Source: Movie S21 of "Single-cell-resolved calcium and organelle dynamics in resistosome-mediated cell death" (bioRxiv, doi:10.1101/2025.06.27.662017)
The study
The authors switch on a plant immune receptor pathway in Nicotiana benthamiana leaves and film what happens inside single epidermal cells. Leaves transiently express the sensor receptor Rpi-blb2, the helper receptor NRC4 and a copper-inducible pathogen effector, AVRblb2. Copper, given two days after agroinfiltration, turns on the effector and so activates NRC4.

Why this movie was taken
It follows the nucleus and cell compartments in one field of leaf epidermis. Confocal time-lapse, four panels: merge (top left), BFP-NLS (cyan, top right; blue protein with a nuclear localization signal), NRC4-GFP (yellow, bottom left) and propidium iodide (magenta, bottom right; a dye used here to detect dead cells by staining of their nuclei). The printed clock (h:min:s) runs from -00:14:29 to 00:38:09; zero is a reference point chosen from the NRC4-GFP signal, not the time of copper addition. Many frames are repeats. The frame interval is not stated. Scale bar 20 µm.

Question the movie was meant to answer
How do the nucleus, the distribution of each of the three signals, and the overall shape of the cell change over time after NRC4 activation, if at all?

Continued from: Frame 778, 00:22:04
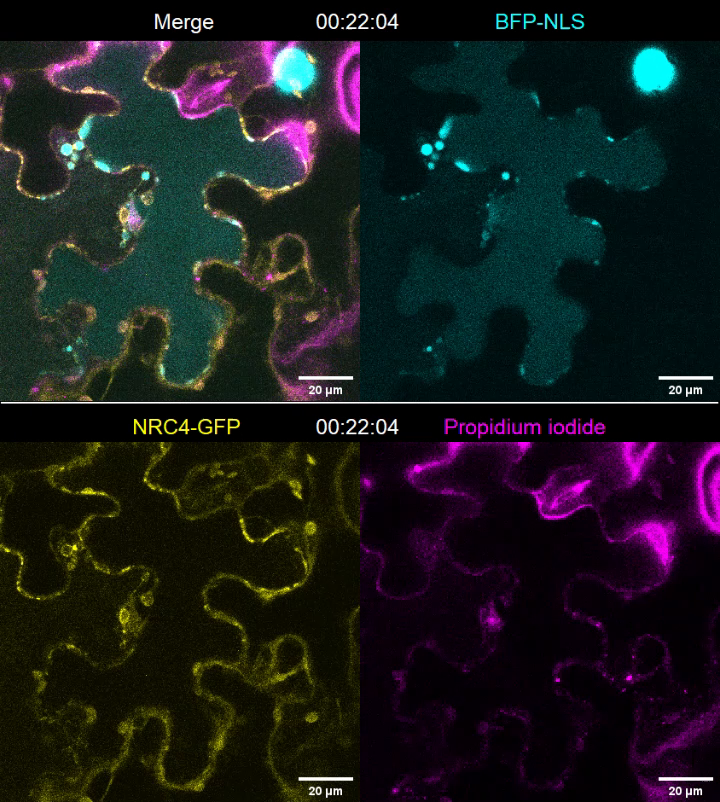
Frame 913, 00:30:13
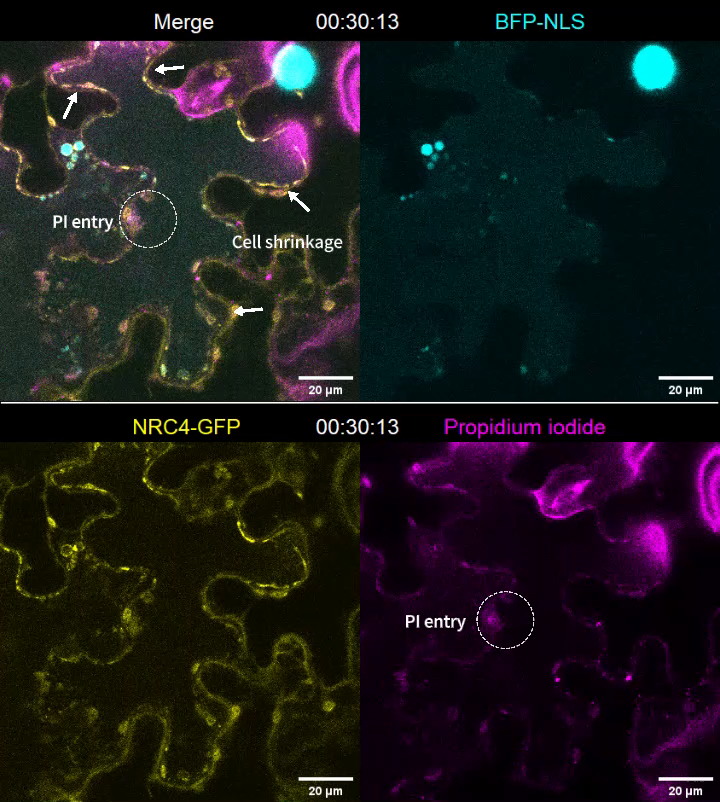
The central cell is now failing at its outer boundary, five to six minutes after its tonoplast. From about 27 min a propidium iodide haze rises throughout its lumen, including lobes far from the nucleus, while lumens of living cells to the right stay dark. The BFP-NLS haze, level from about 23 min, loses roughly a third of its strength between 27:50 and 28:50. Dye entering as protein leaves is what a permeable plasma membrane predicts, and it repeats the left cell's sequence.

The nuclear remnant supports this less directly: its compact propidium iodide spot dims sharply by 23:30, then a broader patch forms after about 27 min, near the label "PI entry". The early dimming suggests that the first spot was material dispersed or degraded by sap, not stable dye-bound chromatin.

One elongated BFP-NLS pocket above the nucleus vanishes by about 27 min, presumably bursting, and the bead beside it fades to about half; the left droplets stay bright, probably still sealed.

At the arrowed borders, NRC4-GFP increasingly resolves into paired lines, consistent with the dying cell withdrawing from its neighbours as turgor fails. The shrinkage is slight because the wall holds the lobes. Lower-right cells keep remodelling strands and the nucleus beside the stoma stays full, so they remain alive.

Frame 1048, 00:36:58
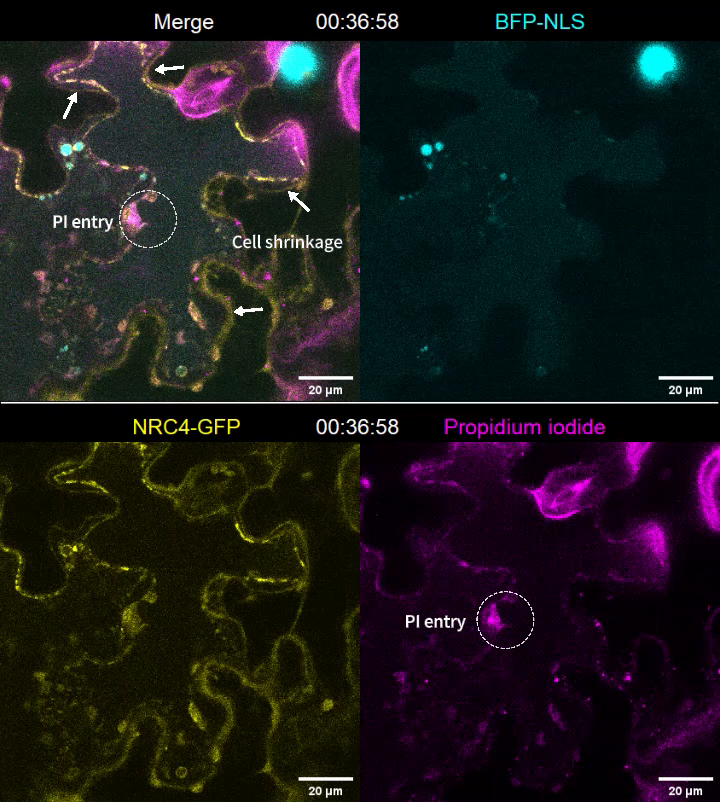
The central cell has reached a late, slow stage of death. Propidium iodide in its nuclear remnant strengthens gradually from about 31 to 37 min and tightens into an angular patch, which fits dye binding to exposed, condensing chromatin. The dye haze also keeps rising across the lumen in separate lobes, whereas lumens of living cells on the right stay dark, so the plasma membrane remains permeable. In the upper-right lobe the brightest signal instead fades and draws back toward the edge; a tilted wall probably contributes there.

The remaining weak BFP-NLS haze hardly changes, so protein is no longer escaping quickly. The wall may slow it, the holes may pass a small dye more readily, or some of the signal may be autofluorescence of dead contents.

Paired NRC4-GFP lines separate more clearly at the upper-left border, as expected of slight protoplast withdrawal.

The dead cells' vesicles and BFP-NLS droplets stay almost fixed, while neighbours on the right keep rebuilding NRC4-labelled strands. The nucleus beside the stoma stays full, so death remains local.

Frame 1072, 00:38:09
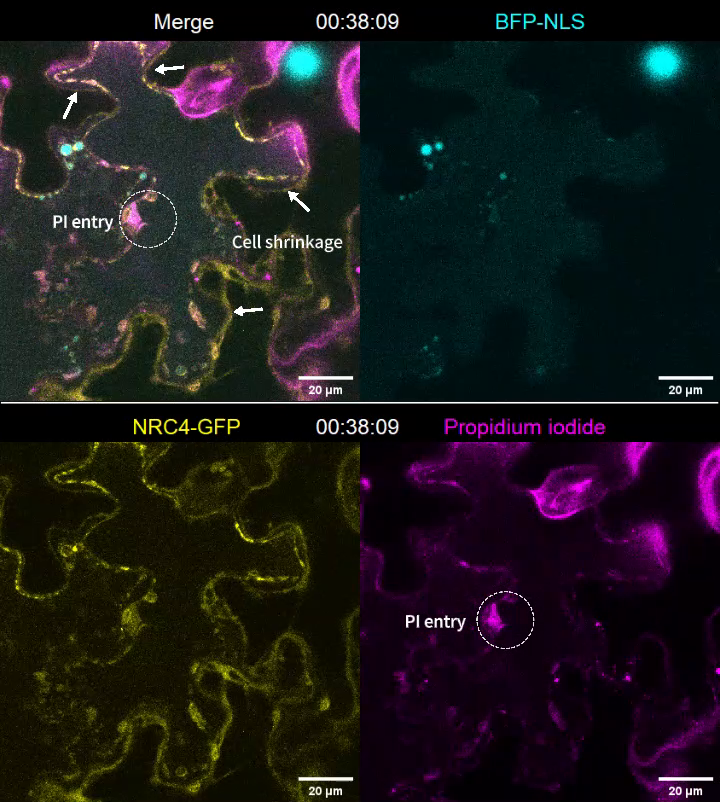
The dead central cell is now almost static, while living cells next to it keep working. Over the last 71 s its propidium iodide-stained nuclear remnant keeps its angular shape and brightness, so dye binding is near a plateau or too slow to detect. The paired NRC4-GFP lines do not visibly separate further, suggesting that protoplast withdrawal has slowed, with the wall still preserving the lobed outline. Faint BFP-NLS remains in the lumen, and the bright droplets stay fixed, as expected without cytoplasmic streaming.

In the right-hand neighbours, NRC4-GFP-labelled cytoplasm thickens into strands across the lobe tips within tens of seconds, while a long thin strand disappears. That needs an intact vacuole and probably actin–myosin transport. The nucleus beside the stoma shifts by about 2 µm and retains BFP-NLS; its softer edge could reflect depth.

In the central cell, the visible order was slow nuclear leakage, tonoplast rupture with rapid nuclear emptying, then propidium iodide entry and slight shrinkage.

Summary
Rpi-blb2 senses AVRblb2 and signals to NRC4, which in other work forms resistosomes at the plasma membrane that admit calcium. Here two adjacent cells die separately, each by stepwise loss of membrane barriers. Until about -2 min, nuclei hold BFP-NLS and cytoplasm streams. The left cell, whose nucleus is out of view, then leaks BFP-NLS into its peripheral cytoplasm; its tonoplast fails at about 10:10, and from about 13:50 propidium iodide enters its lumen as BFP-NLS drops.

The central cell owns the visible nucleus, which lies against the wall shared with the left cell. It narrows from about 15 to 12 µm as NRC4-GFP forms border puncta around zero. At about 4:23 bright points extend from it (labelled NE breakdown), and BFP-NLS spreads outward through that cell's periphery over the next minutes. At 21:32 its tonoplast fails and the nucleus empties by 22:04. From about 27 min propidium iodide enters the lumen while the BFP-NLS haze drops; the nuclear remnant then stains more strongly to 37 min, and paired NRC4-GFP lines suggest slight protoplast withdrawal. In other hypersensitive deaths too, vacuolar membrane breakdown precedes cell death [PMC4390986]. Right-hand neighbours keep remodelling strands to 38:09.

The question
The movie answers this largely. The central nucleus goes from round (-00:14:29) to oval and pointed (04:36), becomes part of a rounded BFP-NLS-filled body (21:25), then empties into an angular remnant (22:04, 38:09). BFP-NLS moves from nucleus to peripheral cytoplasm (left cell from about -2 min, central cell from about 5 min), then into the lumen (about 10:10 and 21:32). NRC4-GFP becomes punctate at borders near zero, roughly doubles inside the nuclear area between 04:36 and 10:17, and reaches the lumens only faintly. Propidium iodide reaches the left lumen at about 13:50 and the central lumen at about 27 min; earlier spots in the nucleus are not reliable evidence of death. Cell shape changes little, with slight withdrawal at 38:09. Without a control lacking copper, the movie cannot prove that NRC4 activation caused these changes.

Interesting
1. The nuclear area stays bright for about 17 min after the labelled envelope breakdown, then empties within about 30 s of tonoplast rupture. The tonoplast may be the real barrier, holding leaked marker in a pouch around the nucleus; alternatively, sap or osmotic shock finishes off a leaky envelope. Movie S20 shows the same order in another cell, with a shorter gap of several minutes. The timing is clear, the cause a guess. An envelope marker with a tonoplast marker, and nuclear reporters of different sizes, would test it.

2. Rounded BFP-NLS droplets in or beside the left cell survive to 38:09 while the luminal haze fades. They are probably membrane-sealed cytoplasm protected from the sap. I am moderately sure. Membrane and pH markers, or correlative electron microscopy, could show this.

3. Adjacent cells die out of step but in the same order: tonoplast failures are about 11 min apart, and in each cell dye enters as luminal protein drops, about 3.5 and 5–6 min later. Right-hand neighbours keep streaming. Tonoplast rupture may commit the plasma membrane to fail, perhaps through released hydrolases; uneven receptor or effector expression could set the start time. The timing is clear, the causes unknown. Measuring expression, calcium and dye entry per cell across many fields would separate these explanations.

